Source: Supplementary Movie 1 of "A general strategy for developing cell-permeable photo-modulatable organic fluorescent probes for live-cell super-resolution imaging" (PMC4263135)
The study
The authors build small organic fluorescent probes for single-molecule localization microscopy in live cells. Each probe joins a dye, a recognition unit and, in most cases, a short arginine-rich peptide, (rR)3R2, meant to carry it into cells. Several dyes are compared.

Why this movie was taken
It is the raw imaging test of probe 1, which carries the dye FITC and Lifeact, a 17-amino-acid peptide that binds F-actin reversibly. Live BSC-1 cells (African green monkey kidney) were incubated with 15 µM probe for 30 min. There is one greyscale panel; brightness is FITC fluorescence. Excitation was at 488 nm, 0.36 kW per square cm, with no imaging additive. There are 500 frames at 100 Hz, so 10 ms apart, about 5 s in all. Scale bar 10 µm. No clock is printed. The microscope is probably the authors' TIRF set-up with an EMCCD camera, but the caption does not say so.

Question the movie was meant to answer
How does the FITC signal behave from frame to frame under continuous laser light in live cells, and does that behaviour suit single-molecule localization imaging?

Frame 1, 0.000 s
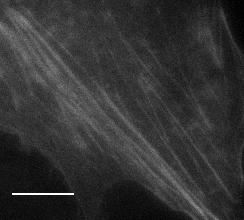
The actin cytoskeleton of a spread BSC-1 cell is organised here into stress fibres, nearly parallel bundles that run the length of the field and converge into a thick cable toward one end of the cell. In such cells, stress fibres are known to be cross-linked actin filaments with myosin II, which pull against adhesions to the substrate. The concave cell margins, one lined by a thin bundle, fit a cell under tension, though neither myosin nor adhesions are labelled.

The FITC-Lifeact probe has entered the living cell and found F-actin, since the fibres stand out against the cytoplasm while the cell-free areas stay dark. The haze between fibres is probably unbound probe mixed with fine cortical actin and out-of-focus signal. Lifeact is known to bind weakly and exchange quickly, so each fibre should hold a changing population of probes.

At this moment so many dyes emit together that the bundles look continuous and no single molecule can be picked out. Localization needs most dyes dark, with a few separate emitters in each frame. The experiment asks whether continuous 488 nm light, without additives, drives FITC into that state, by bleaching or by reversible dark states, and whether flashes then continue as dyes recover or fresh probe binds.

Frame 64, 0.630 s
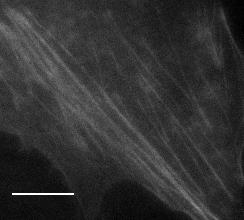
The FITC-Lifeact population is already losing emitters, although it still shines as a dense ensemble after about 0.6 s of continuous 488 nm light. The stress fibres have dimmed by only 3 to 4%, little enough to miss by eye, and the loss is gradual: the first tenth of a second costs about 1%, with no steep early drop. The bundles remain continuous, and no isolated flashes rise above the noise. A few thin fibres beside the main cable look crisper now, but this is no larger than frame-to-frame variation and could come from compression, so I would not call it new actin.

The fibres also keep their positions, as expected for stress fibres, which usually remodel over seconds to minutes. A steady fibre need not mean steady probes: in other studies Lifeact stays on F-actin for less than a second (PMC7842966), so many molecules have probably exchanged already. Fluorescein is known to bleach readily, so either dye loss is still modest at this dose or unbleached probe is replacing what is lost. The ensemble signal cannot separate these. The labelling remains too dense for single-molecule localization.

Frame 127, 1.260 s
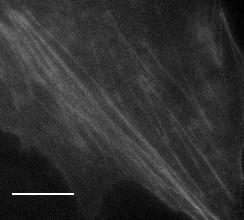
The FITC-Lifeact pool keeps losing emitting dyes. Over this interval the stress fibres dim by nearly 5% and the haze between them by about as much, without a sudden drop, bringing the fibres about 8% below their starting brightness. The likeliest cause is FITC entering long dark states or bleaching irreversibly under the continuous 488 nm light, slightly faster than recovery or fresh probe makes up for it.

Fibres and haze fade together, which fits light acting on all the dye while rapid Lifeact exchange mixes the bound and free pools. Actin disassembly is a poor explanation: the bundles keep their positions and layout, and the haze would not be expected to fade with them. Changes in crispness along the broad bundle come and go between frames, so they are not filament remodelling or resolvable blinking. No isolated flashes stand out. The loss moves the dye population only a little toward sparseness, and the emitters still overlap far too much for localization.

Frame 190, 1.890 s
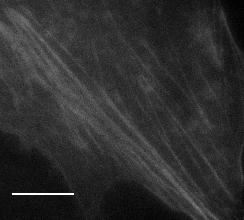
The FITC-Lifeact pool goes on losing emitters at almost the same pace. Stress fibres are between 4 and 5% dimmer than at 1.26 s and the haze fades with them, with no step, acceleration or slowing. The bundles still stand out from the cytoplasm, so probe remains on F-actin, and the fibre layout is unchanged.

The slowness is informative. From fluorescein's known absorption and typical bleaching yields, a dye held in light of this intensity would be expected to bleach within a fraction of a second, though the cell environment can change that. Resupply may slow the loss: bleached Lifeact leaves the filament and fresh probe takes its place, perhaps from cytoplasm above the lit layer if this is TIRF. Resupply alone is not an easy fit, however, because bound dye bleaching faster than it exchanges should have made the fibres drop steeply at first, and they did not, unless the light was already on before recording. A lower local dose, a tougher dye or recovery from dark states could contribute, and ensemble brightness cannot tell these apart.

Grainy variation along the broad bundle does not persist as discrete spots, so I cannot call it single-molecule blinking. Emitters still overlap too heavily for localization.

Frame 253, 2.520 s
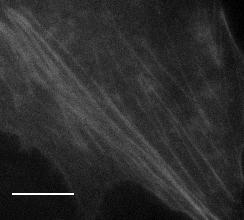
The FITC-Lifeact pool loses about another 4% of its signal over this interval, so that halfway through the recording the fibres are about 15% dimmer than at the start. Haze fades in nearly the same proportion and the fibres keep their layout. The balance between bound and free probe therefore looks roughly steady while the emitting total shrinks, with no sign that the light is driving probe off F-actin or breaking down the bundles. The faint thin fibres beside the main cable vary in sharpness from frame to frame, without a lasting gain or loss.

Continuous light has not produced visible blinking. One likely reason is that the triplet state of FITC is taken to last only about 20 microseconds (a decay rate of 50,000 per second is used for it in PMC6271172), so such dark periods would average out within a 10 ms exposure. Sparse flashes would need longer-lived dark states or a much smaller emitting pool. Single molecules may be fluctuating here, but the many overlapping dyes would hide them.

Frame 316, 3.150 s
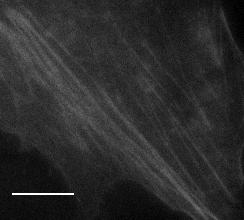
The FITC-Lifeact pool keeps shrinking gradually: stress fibres and haze lose about 4% more over this interval, and the fibres are now almost 20% below their starting brightness. The change is easily lost by eye in the grain between neighbouring frames, but it has hardly slowed. The fibres keep their positions and their proportion to the haze.

The thin fibres beside the main cable and the bundle along the cell margin are the more telling places, because fewer filaments should offer fewer binding sites and so reveal single-molecule flashes first. They still appear as faint lines, and their brief gaps and grain do not resolve into distinct spots. Even these small bundles therefore probably carry several emitting probes per resolvable length, alongside unbound probe in the background. Loading at 15 µM may keep occupancy high, though the concentration inside the cell is unknown. After about 3 s of light, the signal still suits conventional imaging of actin rather than localization.

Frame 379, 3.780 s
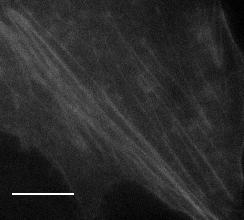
The FITC-Lifeact pool loses about 4% more emission from fibres and haze alike, bringing the fibres about 22% below the start. Brief differences in sharpness along the broad bundle do not last or move along the fibres. Probe is still held on F-actin in the same pattern, and no separate flashes appear.

Such a smooth decline is what a crowded pool should give. If each resolvable stretch of fibre holds many dyes that bind, leave, darken and recover independently, their fluctuations largely cancel and the sum falls without flickering. The absence of visible blinking therefore does not show that individual FITC molecules are stable.

The cell margins and bundles also hold their positions, with the clear margins staying within about 0.1 µm, so the light has caused no visible retraction or fibre breakage so far. Slower photodamage, from reactive oxygen that excited fluorescein is known to generate, could not be ruled out in under 4 s.

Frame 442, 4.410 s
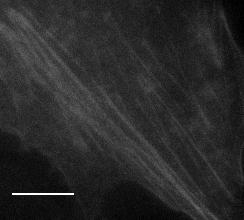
The FITC-Lifeact pool continues to fade, by 2 to 3% over this interval, perhaps a little more slowly than before; the fibres retain about three quarters of their starting signal. Differences in crispness along the broad bundle appear and vanish without moving along it, and no discrete flashes emerge.

Using fluorescein's known absorption, a dye held at the stated intensity for 4.4 s would have been excited about a million times, many times over its usual bleaching limit. A fixed set of such dyes should have faded steeply, whereas this pool is declining with a time constant of roughly 15 s. FITC-Lifeact bleached on the fibres may be replaced from a large unbleached cytoplasmic pool. That replacement would have to be large and fast, since fibres fade with the haze instead of ahead of it, so a protective cell environment or weaker light than stated remains equally worth considering.

Exchange would preserve a continuous actin image, but it would also work against localization, because the fibres refill before emitters become sparse. Unresolved molecular blinking remains possible, but nothing here demonstrates it.

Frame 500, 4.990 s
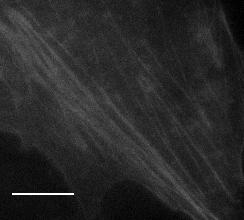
The FITC-Lifeact pool ends the recording as a dense, overlapping ensemble that is still fading, by 3 to 4% since 4.41 s. Brief changes in the sharpness of a thin fibre are too inconsistent to count as blinking or new actin.

Over 5 s, then, FITC lost about a quarter of its signal, spread over the whole recording with only slight slowing, and never thinned to separate flashes. The main cable at the tapered end of the cell lost most: its contrast over its surroundings fell by about 32%, against about 26% in the rest of the broad bundle. A smaller local store of replacement probe in that narrow region could explain this, but so could stronger light there. Actin supplied a stable scaffold throughout, so the fading reflects the dye and perhaps its exchange rather than filament loss. Dye replacement, bleaching resistance, weaker local light and recovery from dark states all remain possible brakes on it; recovery after a dark pause, or a fixed-cell comparison, would help separate them.

In these conditions, FITC suits ordinary live imaging of F-actin but looks poorly suited to single-molecule localization. That needs a dye that spends most of its time dark, or far sparser labelling. Blinking hidden within the crowd cannot be excluded.

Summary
FITC-Lifeact enters living BSC-1 cells and binds F-actin reversibly, so each stress fibre should carry a changing population of probe. The haze between fibres probably combines free probe, fine cortical actin and probe on actin monomers, for which Lifeact has high affinity (PMC7717565). At 0 s, parallel stress fibres converging into a thick cable were labelled continuously. From then on the signal fell smoothly, by 2 to 5% in each 0.6 s step, with only slight slowing. By 4.99 s fibres and haze had each lost about a quarter, roughly a 15 s exponential decline, and the cable at the tapered cell end had lost somewhat more. Fibres and cell margins kept their positions, so actin loss is an unlikely cause. Bleaching or long dark states probably removed emitters; drift in laser power could add to it but would not by itself explain the regional difference. Exchange with unbleached cytoplasmic probe may have replaced some, but that is inferred, since this movie shows only the summed signal. No separate flashes appeared.

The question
Under continuous 488 nm light, FITC stays a dense, overlapping ensemble that fades by about a quarter over 5 s without resolvable blinking. That behaviour suits conventional live imaging of F-actin and is poorly suited to single-molecule localization, which needs most dyes dark and a few isolated emitters per frame. The movie answers clearly for this labelling and illumination: through all 500 frames the fibres stay continuous, and brief spots are no more than noise would give. In the study's recording of the PA-RhB probe in BSC-1 cells, tens of separate flashes stand out in every frame by the same criterion, although laser line and power differ. The movie answers only partly for FITC itself: a flash about a quarter as bright as the main fibres would have been found, but dimmer ones could hide in the crowd and in compression.

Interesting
First, the fibres outlast the bleaching expected of a fixed fluorescein population at the stated intensity. Probe exchange could explain this, but low to moderate confidence: fibres fade alongside the haze with no steep first phase, so replacement would have to keep pace with bleaching, and local dose and dye stability are unknown. FRAP of one fibre, or the same illumination on fixed cells with covalently attached dye, would test it.

Second, very few bright puncta appear in the cytoplasm, although arginine-rich peptides often enter through endosomes (PMC3904941). One small, stationary cluster of spots in a dim part of the cell persists throughout and could be trapped probe. Otherwise probe may have reached the cytosol efficiently; low to moderate confidence, since acidic endosomes dim fluorescein and thin illumination would miss deeper ones. Colocalization with endosome markers, a pH-insensitive dye and deeper optical sections would test it.

Third, a short tapered actin patch near the cell margin and a diffuse one among the thin fibres persist throughout, losing about 20% of their contrast, less than the main bundles. They could be actin at adhesions or out-of-focus folds; low confidence. Paxillin co-labelling and a z-stack would distinguish these, and minutes-long imaging with myosin inhibition would test whether they depend on tension.

